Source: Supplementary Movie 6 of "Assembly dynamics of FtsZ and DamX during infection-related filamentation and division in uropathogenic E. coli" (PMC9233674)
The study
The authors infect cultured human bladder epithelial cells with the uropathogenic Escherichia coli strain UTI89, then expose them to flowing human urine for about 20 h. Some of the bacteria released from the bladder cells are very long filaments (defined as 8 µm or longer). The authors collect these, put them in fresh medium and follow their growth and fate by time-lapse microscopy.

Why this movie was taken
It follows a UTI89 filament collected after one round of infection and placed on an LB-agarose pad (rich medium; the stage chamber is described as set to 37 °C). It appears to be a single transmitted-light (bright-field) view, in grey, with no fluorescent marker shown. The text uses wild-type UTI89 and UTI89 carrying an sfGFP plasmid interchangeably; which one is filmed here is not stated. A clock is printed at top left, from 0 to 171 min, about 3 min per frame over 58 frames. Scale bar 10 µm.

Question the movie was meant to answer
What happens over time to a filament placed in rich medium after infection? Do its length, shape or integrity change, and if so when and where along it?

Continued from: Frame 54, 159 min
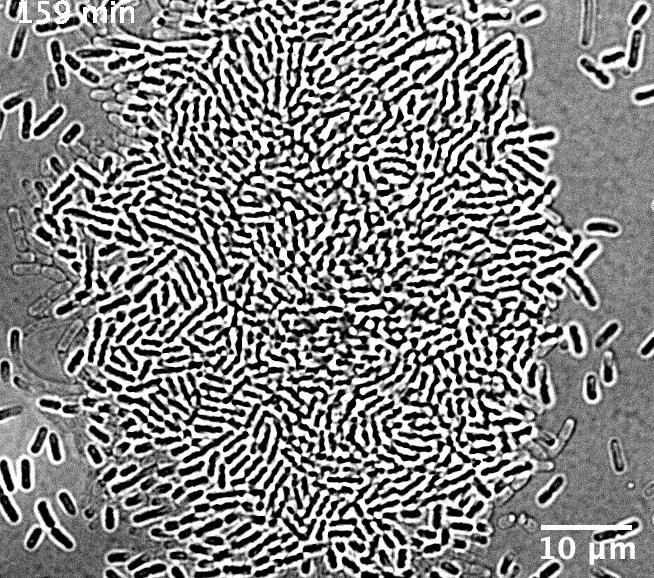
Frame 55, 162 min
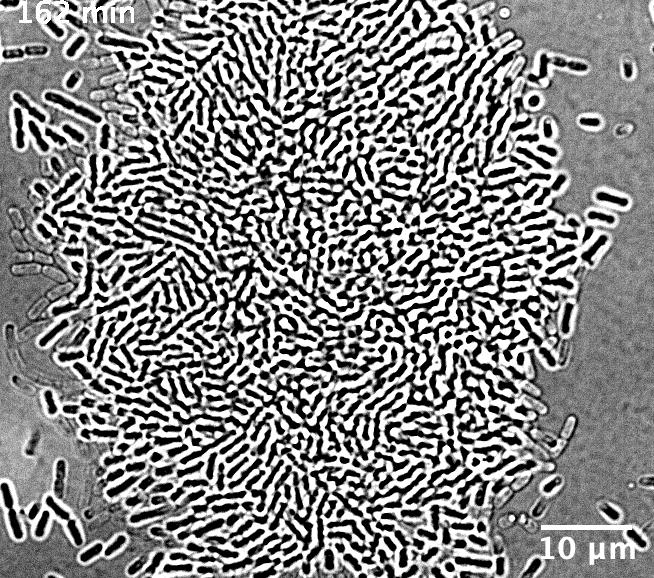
The colony's interior is still reorganising out of plane, and its right half has lost most of its remaining order. Several ranks of side-by-side rods seen there at 159 min give way to short, curved or nearly round profiles, so steep tilt or overlap is probably spreading toward the right flank. Crossing layers can optically break one rod into beads, so these dots are not reliable cell counts or evidence of division.

On the right margin, pale, flat profiles now lie at the upper corner and lower flank where dark rods stood at 159 min. Either dark rods left, exposing pinned cells or imprints, or the same cells settled flat; older pale profiles on the left and lower right have not moved. Beside the upper corner, an isolated round profile about as wide as a rod is probably a cell standing on end, though a rounded cell cannot be excluded.

Loose rods again change places, without an increase in number, and a cluster gathers at upper left, including one about 6–7 µm long. I see no clear lysis.

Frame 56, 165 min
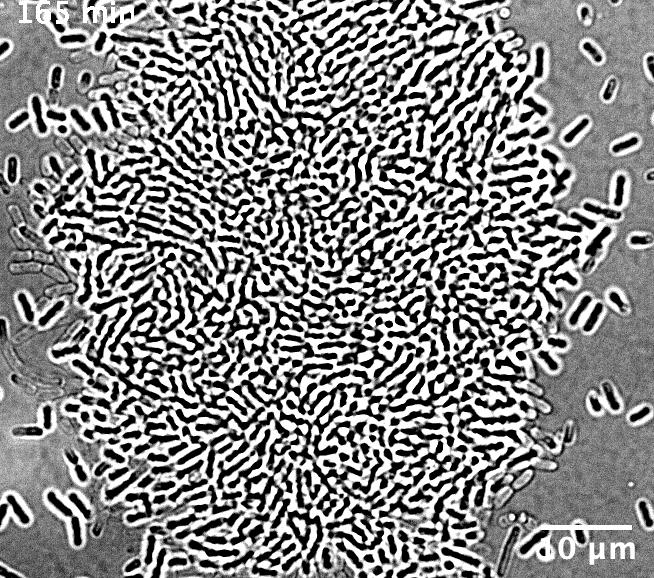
The colony's interior keeps reshuffling out of plane, but the change no longer runs one way. Just below the centre, profiles that were jumbled and dotted at 162 min now include short parallel ranks, while several ranks toward the right flank break into rounder pieces. Rods are probably tipping and settling repeatedly as growth and overlapping layers rearrange them, so the loss of order I described at 162 min is partly reversible or optical.

At the upper-right flank, dark rods now fill the margin where the isolated round profile stood. That profile has gone, consistent with a standing cell that tipped over or moved off, though it cannot be followed.

Loose rods are redistributed again and are more numerous beyond the right margin, including a new side-by-side pair. At upper left, the 6–7 µm rod is no longer evident among mostly short ones; it may have moved or divided. Pale left-fringe profiles stay in place, supporting pinned cells or imprints. I see no clear lysis.

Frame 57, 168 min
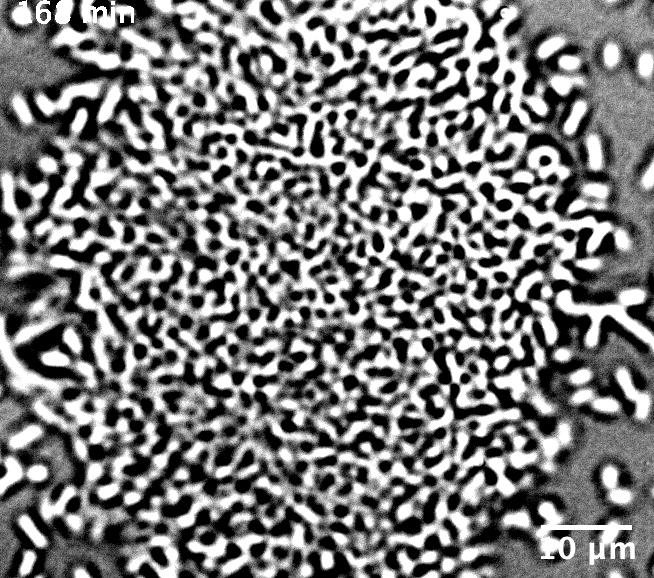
The colony has probably changed much less in these 3 min than its appearance suggests. Even isolated rods beyond the margin switch from dark with bright rims to bright with dark rims, and pinned cells and debris that were sharp at 165 min blur with them. This points to a shift of focus, or of the pad and cells relative to it, not a sudden change in cell state or mass death. The short, dotted interior profiles therefore cannot be counted as cells, divisions or lysis.

The colony remains cohesive, and loose cells still look like intact rods that have changed places again. A branched cluster about 10 µm across now touches the right flank, probably several rods meeting end to end. The curved profile at the left fringe lies where the pinned arc already lay at 162–165 min, so it is most likely that same arc out of focus, not a new filament. A ring just inside the upper-right margin may be an upright or rounded cell, but defocus leaves this open.

Because pinned cells and debris stayed sharp until 165 min, this shift does not account for the earlier darkening of the interior, which still fits cells changing height or tilt.

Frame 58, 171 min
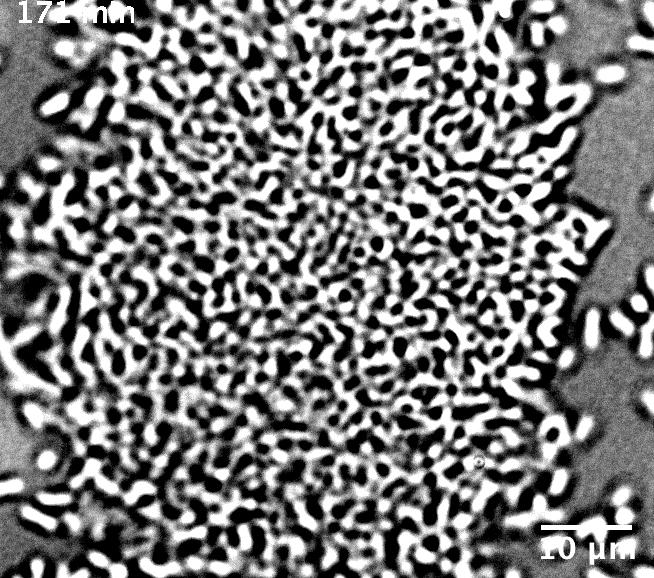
The colony's interior largely holds its pattern over these 3 min, while cells at its right edge keep exchanging places with those around it. Focus changes little, because isolated rods keep the same bright, dark-rimmed look as at 168 min. Much of the blurred interior texture can be matched from one frame to the next, better than in most intervals since 141 min, so no sudden restacking or collapse is happening, although defocus hides individual cells, their growth and their divisions.

The branched cluster on the right flank has gone, supporting a brief meeting of separate rods over a branched cell. Several rods beside the upper-right flank have also left or joined the margin, which now forms sharp points facing empty space. The ring there has vanished and a similar one appears on the lower-right flank, so neither can be identified as a rounded, dying cell. At the left fringe, the curved arc stays put, fitting pinned cells or an imprint.

By the movie's end, the filament has become a cohesive colony of mostly rod-length cells through repeated, asynchronous division, with no clear lysis; hidden filaments cannot be excluded.

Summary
A filament forms when E. coli keeps elongating and copying its chromosomes but stops dividing; when division resumes, its stored length can be cut into rods. Here a roughly 75 µm filament, without visible septa at 0 min, constricts by 6 min, parts at several sites by 9 min and forms about 17 segments by 24 min. Divisions are asynchronous: long members shed rods near their ends at 33–90 min, and one splits internally by 57 min. Visible cells reach about 30 at 48 min, roughly 100 at 72 min and at least 200 at 96 min. Growth speeds up alongside: total length rises about 1.5-fold in the first 24 min and 1.7-fold in the next, then colony area doubles about every 25 min.

Elongating rods then push each other into aligned patches, and the arms meet by about 105 min. From 108 min dark rods appear at scattered interior sites and merge into one domain by 126 min that nears the right margin by 144–147 min, probably because compression lifts or tilts cells. Loose rods surround the colony from 147–150 min. A strong focus change at 168 min obscures the interior, but the colony remains cohesive.

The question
In rich medium the filament grows and divides back into mostly rod-length cells, and its descendants form a colony. Division shows by 6–9 min at the apex, midway along the left arm, at its far tip and on the opposite arm's shoulder, then continues both near filament ends and internally. The smooth curve becomes a staggered chain by 24 min. I see no clear lysis, unlike the burst filament in Supplementary Movie 1, which leaves an empty outline.

The movie answers this clearly for the early fate (0–96 min), but only partly later. Members of about 10–12 µm persist to at least 96 min, a curved cell of about 12 µm is still visible at 153 min, and hidden filaments or deaths cannot be excluded after 120 min. One separate granular cell, present from the start, never visibly grows while it can be followed. One filament cannot show how often recovery happens, and bright-field does not show what blocked division.

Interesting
First, septation is uneven: some segments become rods within 24 min, while others stay long and shed end rods. Limited FtsZ, Min patterning or uneven chromosome segregation could explain this. The pattern is clear, its cause is not. In an earlier infection model UTI89 needed damX, but not sulA, to form filaments [PMC4981707], so labelled FtsZ, MinD, DamX and nucleoids would be the most telling test.

Second, dark rods spread through the colony interior toward its edge, probably as growth pressure pushes cells out of plane, as in other E. coli colonies under agarose, where a second layer starts near the centre [PMC4208374]. I am fairly confident that cell height or tilt changes, since debris and flat marginal cells stay sharp until 165 min; tilt and stacking cannot be told apart. Confocal z-stacks of fluorescent cells under pads of different stiffness, with a viability dye, would separate tilt, stacking and death.

Third, dozens of loose rods appear within 3 min at 150 min, too fast for growth. They may swim or drift through a liquid film. The first lie in open space away from the colony, before its left fringe loosens at 156 min, so some probably came from outside the view, as the authors report for rods arriving late in Supplementary Movie 4; others may have left this colony. Faster imaging over a wider field, a flagellar mutant and differently labelled founders would distinguish these.

